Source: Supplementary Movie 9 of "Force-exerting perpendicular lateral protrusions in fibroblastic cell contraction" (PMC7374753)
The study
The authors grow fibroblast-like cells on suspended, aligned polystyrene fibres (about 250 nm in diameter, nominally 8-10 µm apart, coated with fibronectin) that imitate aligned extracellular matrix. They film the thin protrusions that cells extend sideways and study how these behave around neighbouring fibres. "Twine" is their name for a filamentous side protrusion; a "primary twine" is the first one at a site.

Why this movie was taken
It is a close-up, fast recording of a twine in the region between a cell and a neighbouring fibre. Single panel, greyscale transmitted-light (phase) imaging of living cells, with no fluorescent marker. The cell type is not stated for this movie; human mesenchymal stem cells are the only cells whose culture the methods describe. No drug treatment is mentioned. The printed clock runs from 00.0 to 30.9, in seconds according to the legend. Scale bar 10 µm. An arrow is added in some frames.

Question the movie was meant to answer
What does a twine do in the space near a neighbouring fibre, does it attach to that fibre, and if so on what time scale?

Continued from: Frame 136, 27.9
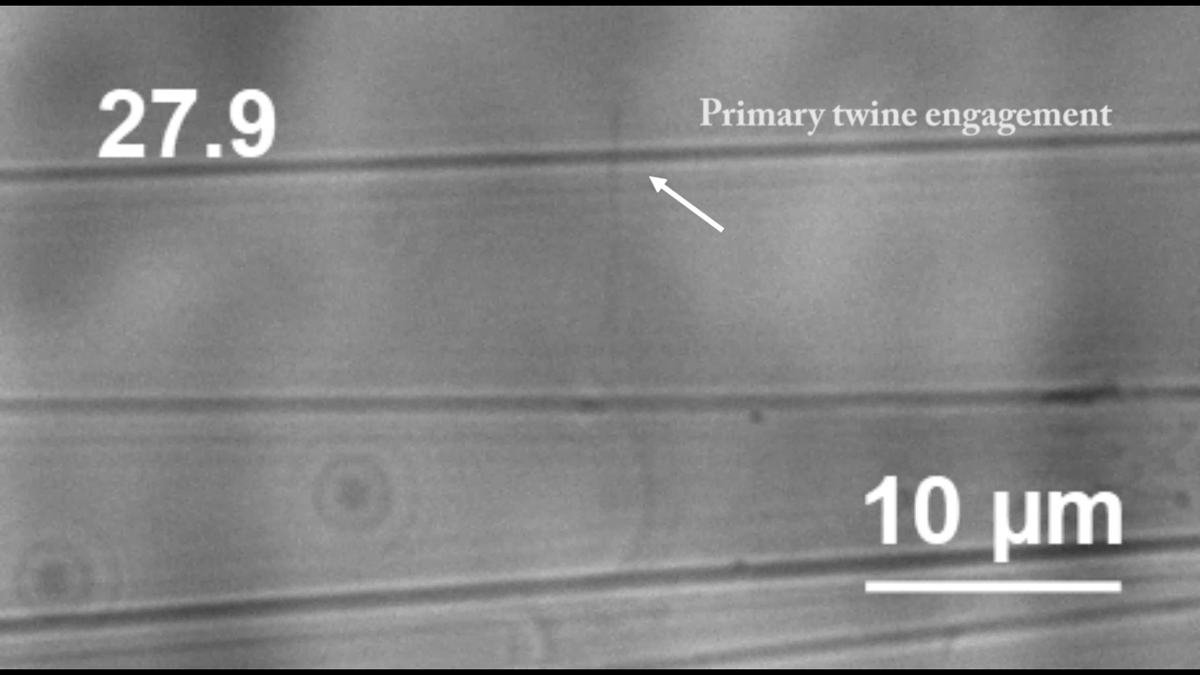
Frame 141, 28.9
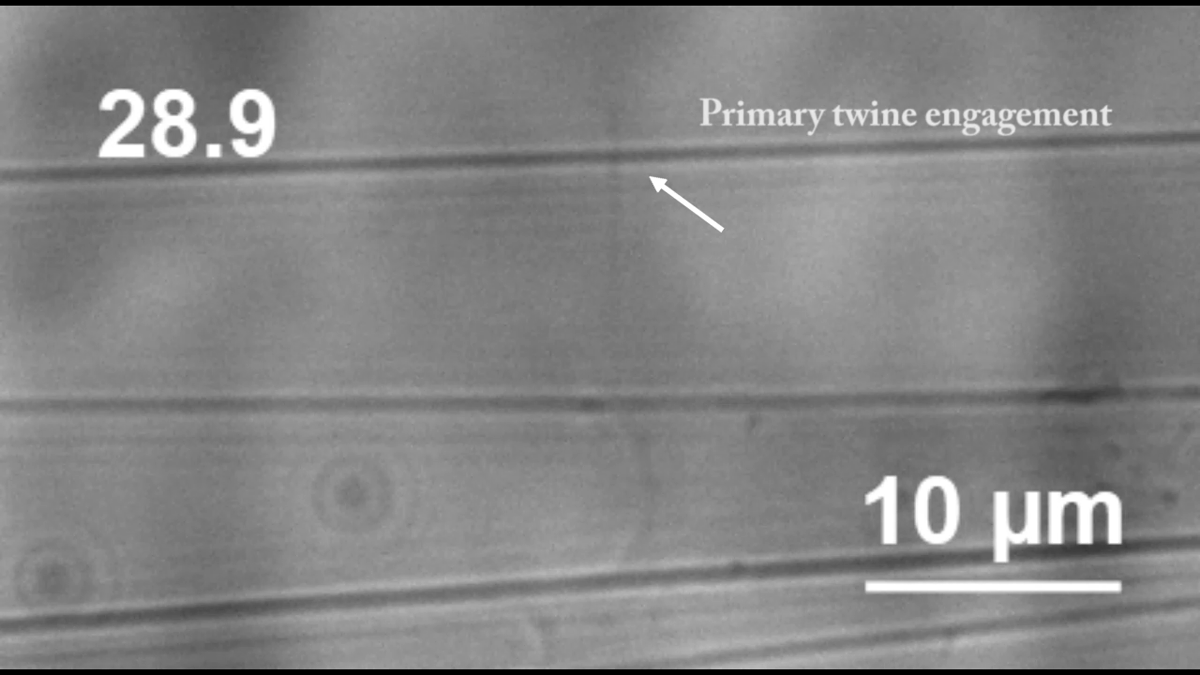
The twine still holds the upper fibre, so the contact has now lasted about 17 s. Its shaft and the overhanging piece are fainter than at 27.9 but still meet at the arrowed site. The shaft keeps its place, while the overhang tips by a few degrees away from the cell side, a shift close to the limit of detection. Fading without a sideways swing of the shaft fits a small change in depth of a tethered filament better than release or retraction.

The cell edge is clear and can be followed up almost to the middle fibre, close to the twine's likely root. It has crept by only about 0.3 µm toward the cell over the whole recording, so the body neither advances into the gap nor visibly draws the twine in. The fibres stay undeflected.

Several micrometres along the middle fibre, on the cell side, a compact spot just below the fibre becomes a short oblique streak, probably cell material turning or moving inside the sheet. The granules also rearrange, with no visible response in the twine.

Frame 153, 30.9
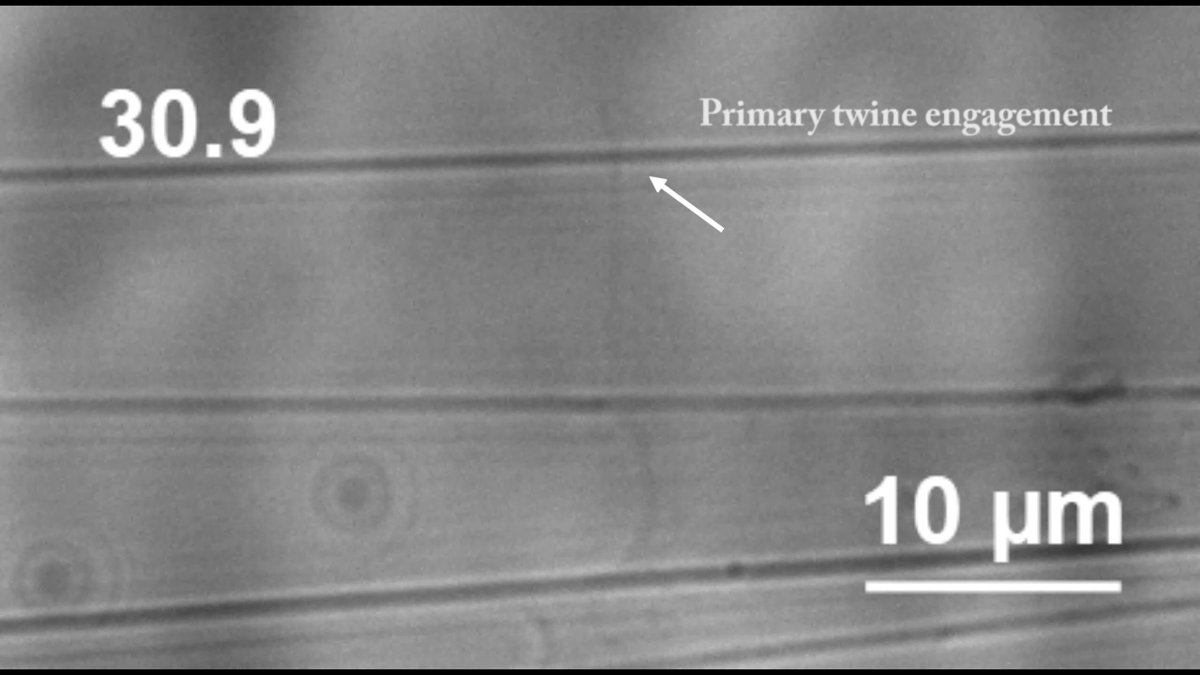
The twine still holds the upper fibre as the recording ends, so the contact has lasted about 19 s. Its shaft stays faint but in line with the arrowed site, while the piece beyond the fibre now leans about 20° away from the cell side, already at 29.9 and still at 30.9. With the crossing and the shaft below it fixed, this favours a free tip that pivots beyond a hold on the side of the shaft.

The cell edge keeps its inward curve, and no fibre bends. The movie therefore supports capture within seconds by a swinging shaft, followed by a tether that persists without visible pulling. Integrin binding to fibronectin is the likely hold, but the frames cannot exclude non-specific sticking. The root is probably at the corner of the cell edge on the middle fibre, although the join itself is not resolved.

Near the granules, dark material on the middle fibre thickens and bulges into the upper gap, probably a ruffle of the cell body, while the short oblique streak fades. Neither change visibly alters the twine.

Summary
A twine lets a cell sample the open gap beside it. Fibronectin on a neighbouring fibre can bind integrins if the shaft reaches it, and a held shaft could later carry tension. Here the cell is probably a thin sheet between the middle and lower fibres, with an inward-curved free edge and granules only behind it. The twine appears rooted near the corner where that edge meets the middle fibre. It hangs below the fibre at 00.0, turns along it by 02.9, enters the upper gap by 04.9 and is nearly perpendicular by 08.9: about 170° in 9 s, if these segments are one shaft. Filopodia rotate and grow far more slowly, so this is probably an existing flexible shaft swinging in three dimensions. By 09.9 it crosses the upper fibre; the crossing shifts 1.2 µm by 10.9 and 1.5 µm back by 11.9, then stays fixed until 30.9. No fibre visibly bends and the cell edge hardly moves, so the twine is held without detectable pulling.

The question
Largely answered. The twine sweeps the gap for several seconds (04.9-08.9), crosses the upper fibre unheld at 09.9-10.9, and stops moving along it from 11.9, where the arrow appears. The change from free to fixed therefore takes about 1-2 s, near the limit of one new image per second. The contact lasts 19 s, to the end of the recording; 12.9, 15.9, 22.9, 27.9 and 30.9 show the crossing at the same site to within about 0.3 µm. Stable engagement within seconds is well supported. Integrin adhesion is likely but not shown: non-specific sticking could look the same, and no pulling tests the bond.

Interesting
1. The twine probably finds the fibre by swinging an already long shaft, not by growing to it (fairly sure; depth changes confuse its length). Flow, thermal motion or activity at the base could drive this. Fast three-dimensional membrane imaging, with and without acute actin or myosin inhibition, would separate these causes.

2. The shaft is held at its side while 1-2 µm of tip stays free: the crossing is fixed, yet the overhang tips about 20° by 29.9 (fairly sure). Labelled integrin or talin would show where adhesion forms; fibres without fibronectin would test its specificity.

3. The twine seems to arise where a tense, concave cell edge meets a fibre, and a small ruffle comes and goes there at 24.9-26.9 (moderately sure of the edge, less of the root). This corner may be a favoured site for protrusion. A membrane label would test continuity, and mapping many twines against edge corners would show whether the link is general.

